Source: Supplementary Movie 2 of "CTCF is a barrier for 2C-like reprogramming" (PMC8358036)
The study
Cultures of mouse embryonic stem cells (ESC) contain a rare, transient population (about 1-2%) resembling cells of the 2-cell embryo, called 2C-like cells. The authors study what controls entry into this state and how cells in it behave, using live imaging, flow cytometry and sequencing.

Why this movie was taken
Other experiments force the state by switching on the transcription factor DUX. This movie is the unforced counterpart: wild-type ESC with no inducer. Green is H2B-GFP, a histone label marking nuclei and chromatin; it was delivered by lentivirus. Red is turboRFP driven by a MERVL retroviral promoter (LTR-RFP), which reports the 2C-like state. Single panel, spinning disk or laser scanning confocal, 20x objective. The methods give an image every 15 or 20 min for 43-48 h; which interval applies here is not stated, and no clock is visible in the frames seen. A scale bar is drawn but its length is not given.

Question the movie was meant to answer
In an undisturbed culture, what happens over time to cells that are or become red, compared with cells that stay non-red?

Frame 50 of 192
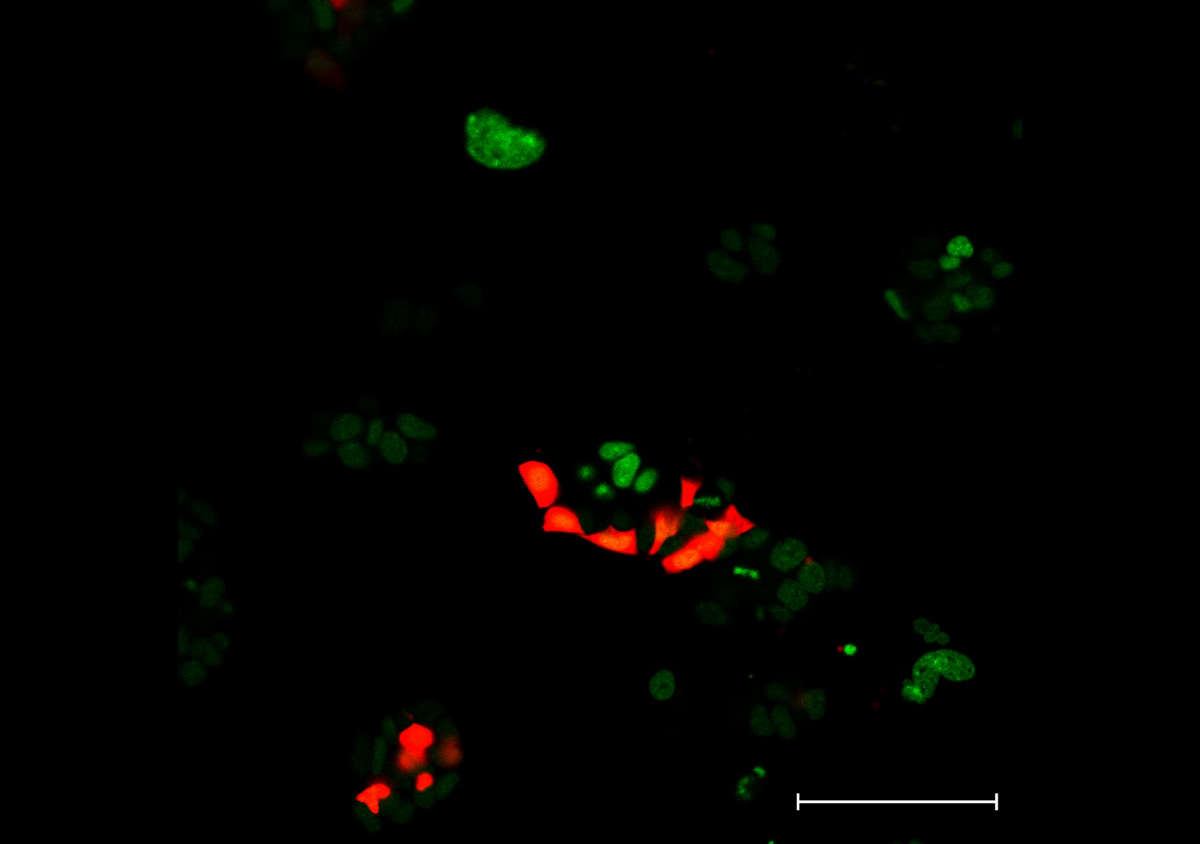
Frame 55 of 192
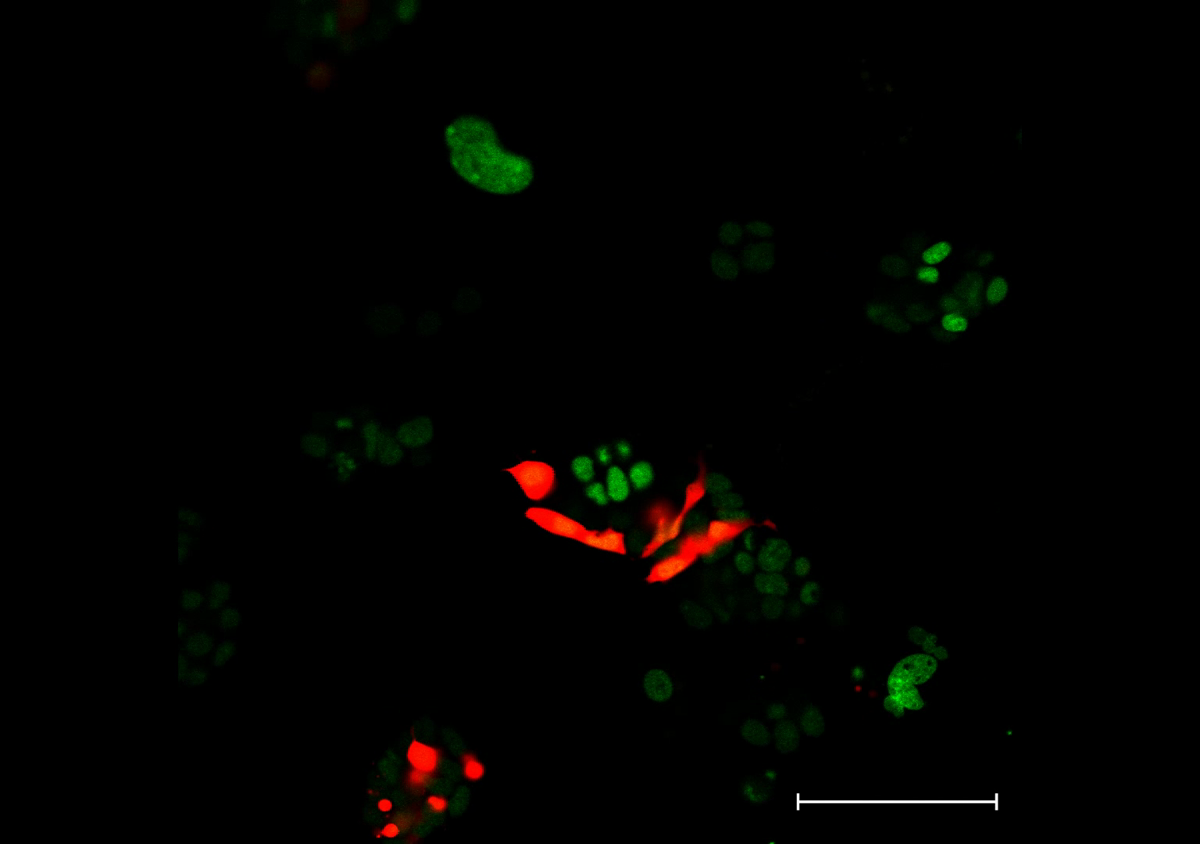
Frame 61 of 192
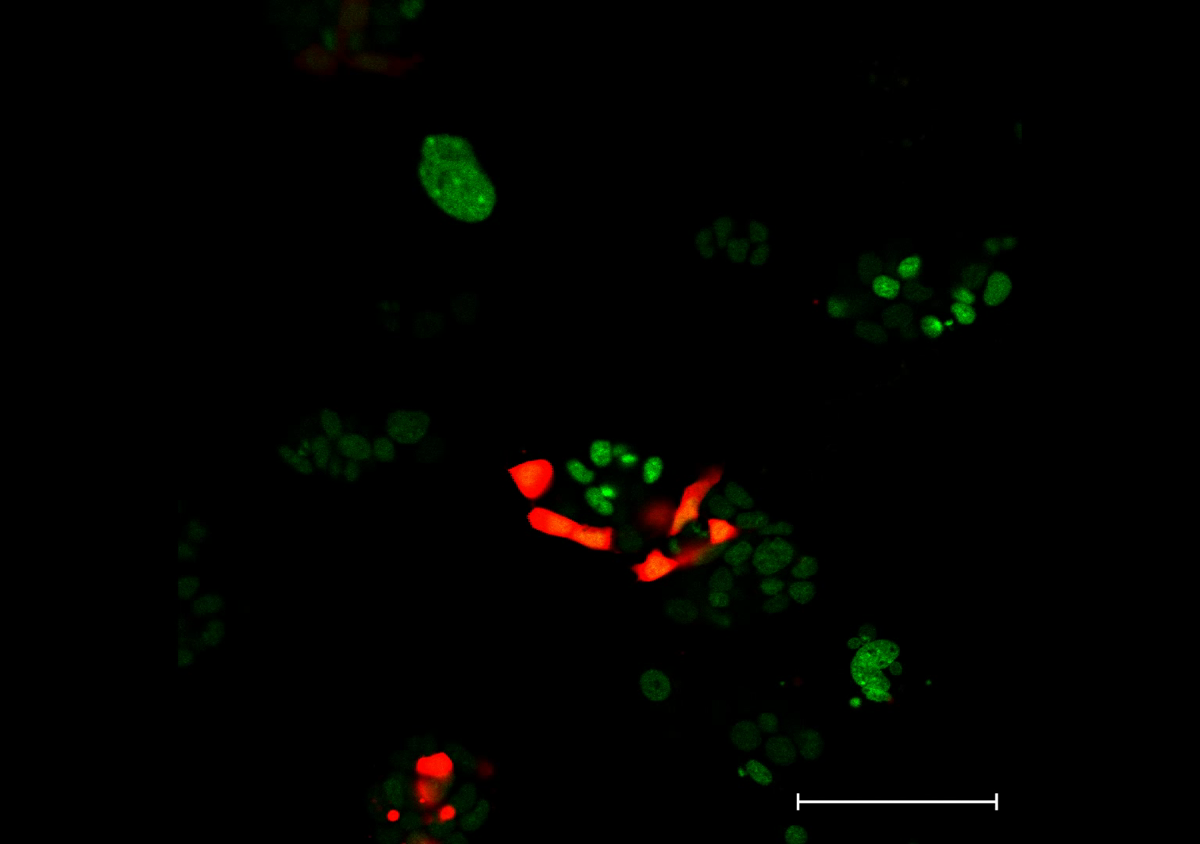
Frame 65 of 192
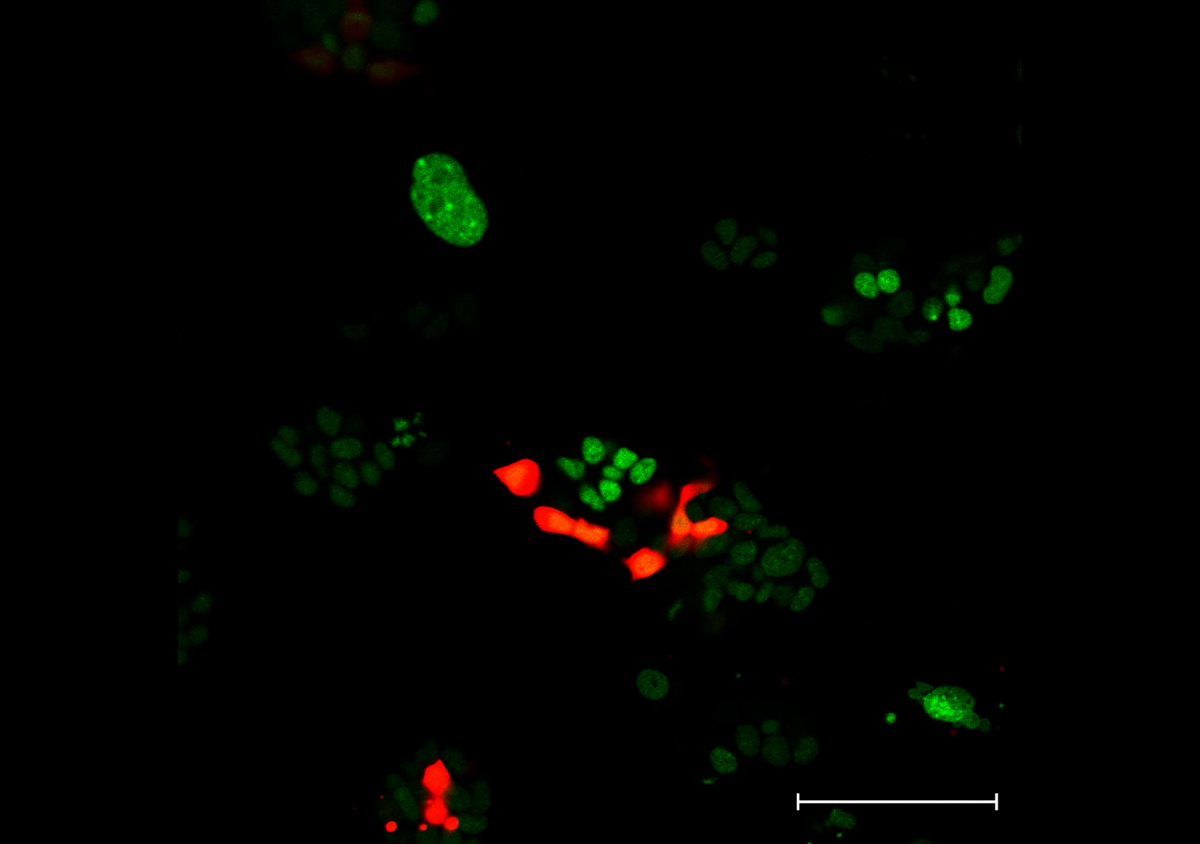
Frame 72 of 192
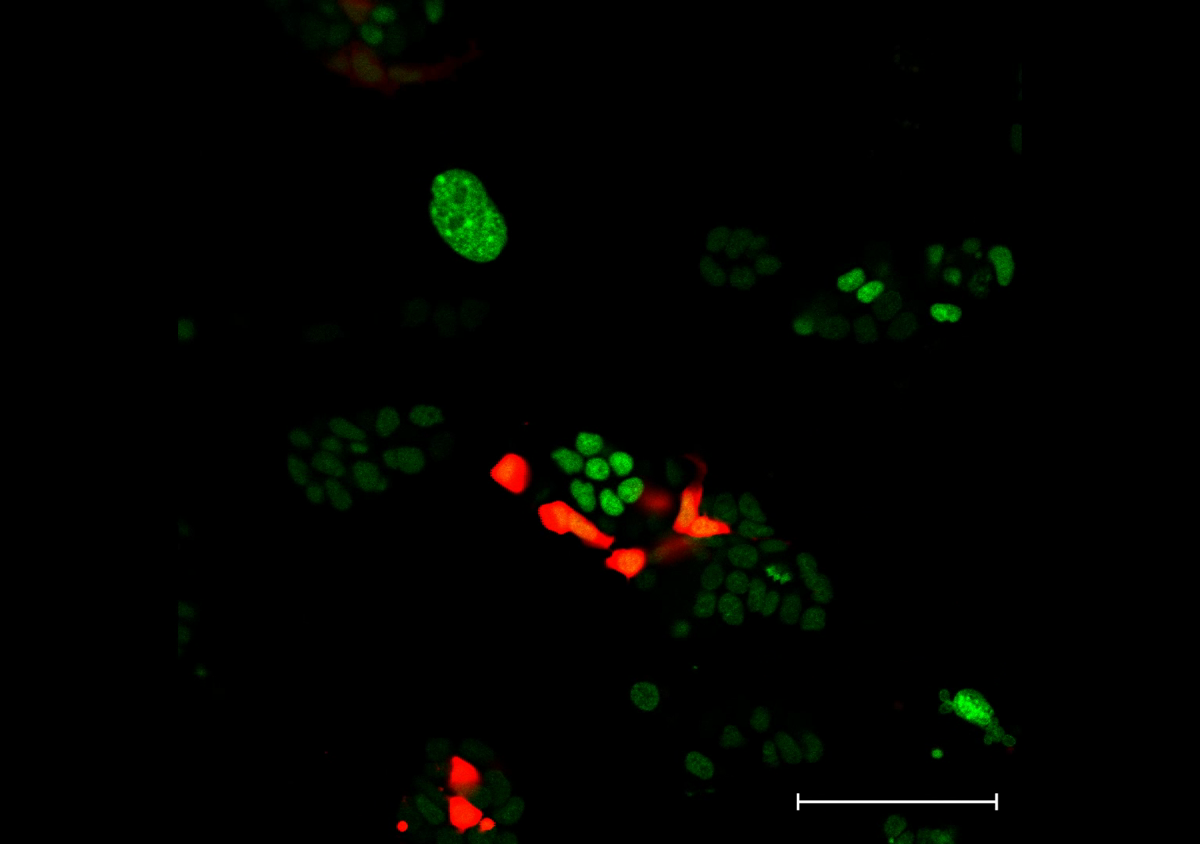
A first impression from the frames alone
Positive cells are lost mostly by interphase fragmentation in a middle window, while negative neighbours expand. Seen: positive cells fragment near frames 51, 75-78, 88 and 102-106. The first central death goes from a smooth nucleus to lumps and pieces with no plate. From about frame 124 the two central survivors do not fragment, and touching negative cells keep multiplying. Inference: the state carries a delayed survival cost that only some cells pay, perhaps DNA damage or DUX-target toxicity, and death does not require mitosis. The sample is small and possibly clonal, and some cells left the plane.

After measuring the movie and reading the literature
Cells in two-cell-like state die between divisions
In an undisturbed mouse stem cell culture, four cells carrying the two-cell-embryo marker were seen to break apart, two of them clearly without starting division, while unmarked neighbours multiplied; the source paper already reports this and marks some of these same cells with arrows.

Mouse embryonic stem cells occasionally enter a two-cell-embryo-like state, marked red here. The first reader reported that red cells are lost mostly by breaking up outside mitosis, in a middle stretch of the movie, while green-only neighbours grow.

What could not be tested comes first. There is no caspase or damage label, the dying cells were already red at the start, and the movie is one plane. Death rates in matched red and green-only cells, and time since entering the state, cannot be measured. An attempt to link each dying cell to an earlier division failed because cells touch and cross.

Four red cells were seen going from intact to fragments: one in the lower colony at 50-53, two in the central colony at 74-79 and 87-88, one in the upper colony at 103-106. Chromatin was readable in two of the four, and neither showed a metaphase plate. The same channel caught four divisions of red cells, so plates were detectable, and the state is not simply fatal. A fifth candidate at 98-112 only blurs out of focus, though the authors arrow cells there.

Neighbours expand: a crude nuclear count in the central region rises from 16 to 78, and 16 sampled frames of the touching colony show no fragmenting nucleus. At least one green-only cell elsewhere died, so green-only death is not absent.

The middle window does not stand. A condensed red body is there at frame 1, others round up at about 18-28, and debris arrives at 127-164. A clustering value near 0.02 was chosen after the fact and leaves these out.

The cause is inference. DNA damage or Dux-target toxicity fits the source paper's raised gammaH2AX and a later paper linking forced Dux, not MERVL alone, to Noxa-dependent apoptosis. This movie tests neither.

The source paper already has the core. Its text reports overt spontaneous death of endogenous 2C-like cells. Supplementary Fig. 2d shows this very colony with death arrows at 19, 22 and 27 h and division arrows at 9 and 35.5 h, and panel e plots 82 and 60 followed cells, most dying. Fig. 3f shows the same after CTCF loss, and red cells also die in both other movies.

What remains is a small detail: two of two readable deaths had no plate. The finding is ordinary for this paper.

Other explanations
1. Broad hazard plus chance and selection: for, early bodies and late debris; against, four selected events lie in 50-106, crude P about 0.02, but post hoc and leaving out the outside events; 65% for the timing. 2. Cohort in step after central divisions at 25-28 and 35-40: fits the two central deaths only, lineage unresolved, cannot cover other colonies; 25% for the timing. 3. Loss from focus: real for blurred cells but does not make the fragments; 5%. 4. Light or lentiviral toxicity: neighbours share light and label and multiply, yet 2C-like cells may be more sensitive; no unilluminated control; 10%. 5. Mitotic catastrophe: no plate in 2 of 2 readable deaths while plates last 2-3 frames in positives; damage carried from an earlier division is not excluded; 10%.

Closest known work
PMC8358036 (source, opened): nearest; same cells, deaths and divisions, plus fate counts. Left as new: only the frame-level detail that 2 of 2 readable deaths lack a plate. PMC12716392 (opened, passages): forced Dux, not MERVL alone, causes Noxa-linked apoptosis with annexin V and caspase 3/7; no tracking of spontaneous cells in the passages read. PMC13273665 (opened, passages): MERVL reporter live imaging, cells entering and leaving the state, stable clones; no death tracking in the passages read. PMC7067586 (not opened, abstract opening): replication stress induces the 2C-like programme through ATR and Dux, so damage could precede the state.

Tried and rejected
Lineage check across frames 38-71: not resolved, so time since division is not claimed per cell. Pyknosis detector: found the frame-1 body but also mitoses, and missed the fragmentation at 75-79, so no death rate. Clustering P about 0.02: post hoc, omits early and late events, not used as support. Repeated frames: none (minimum mean neighbour difference 0.42). Red saturates, so reporter loss is not interpreted.

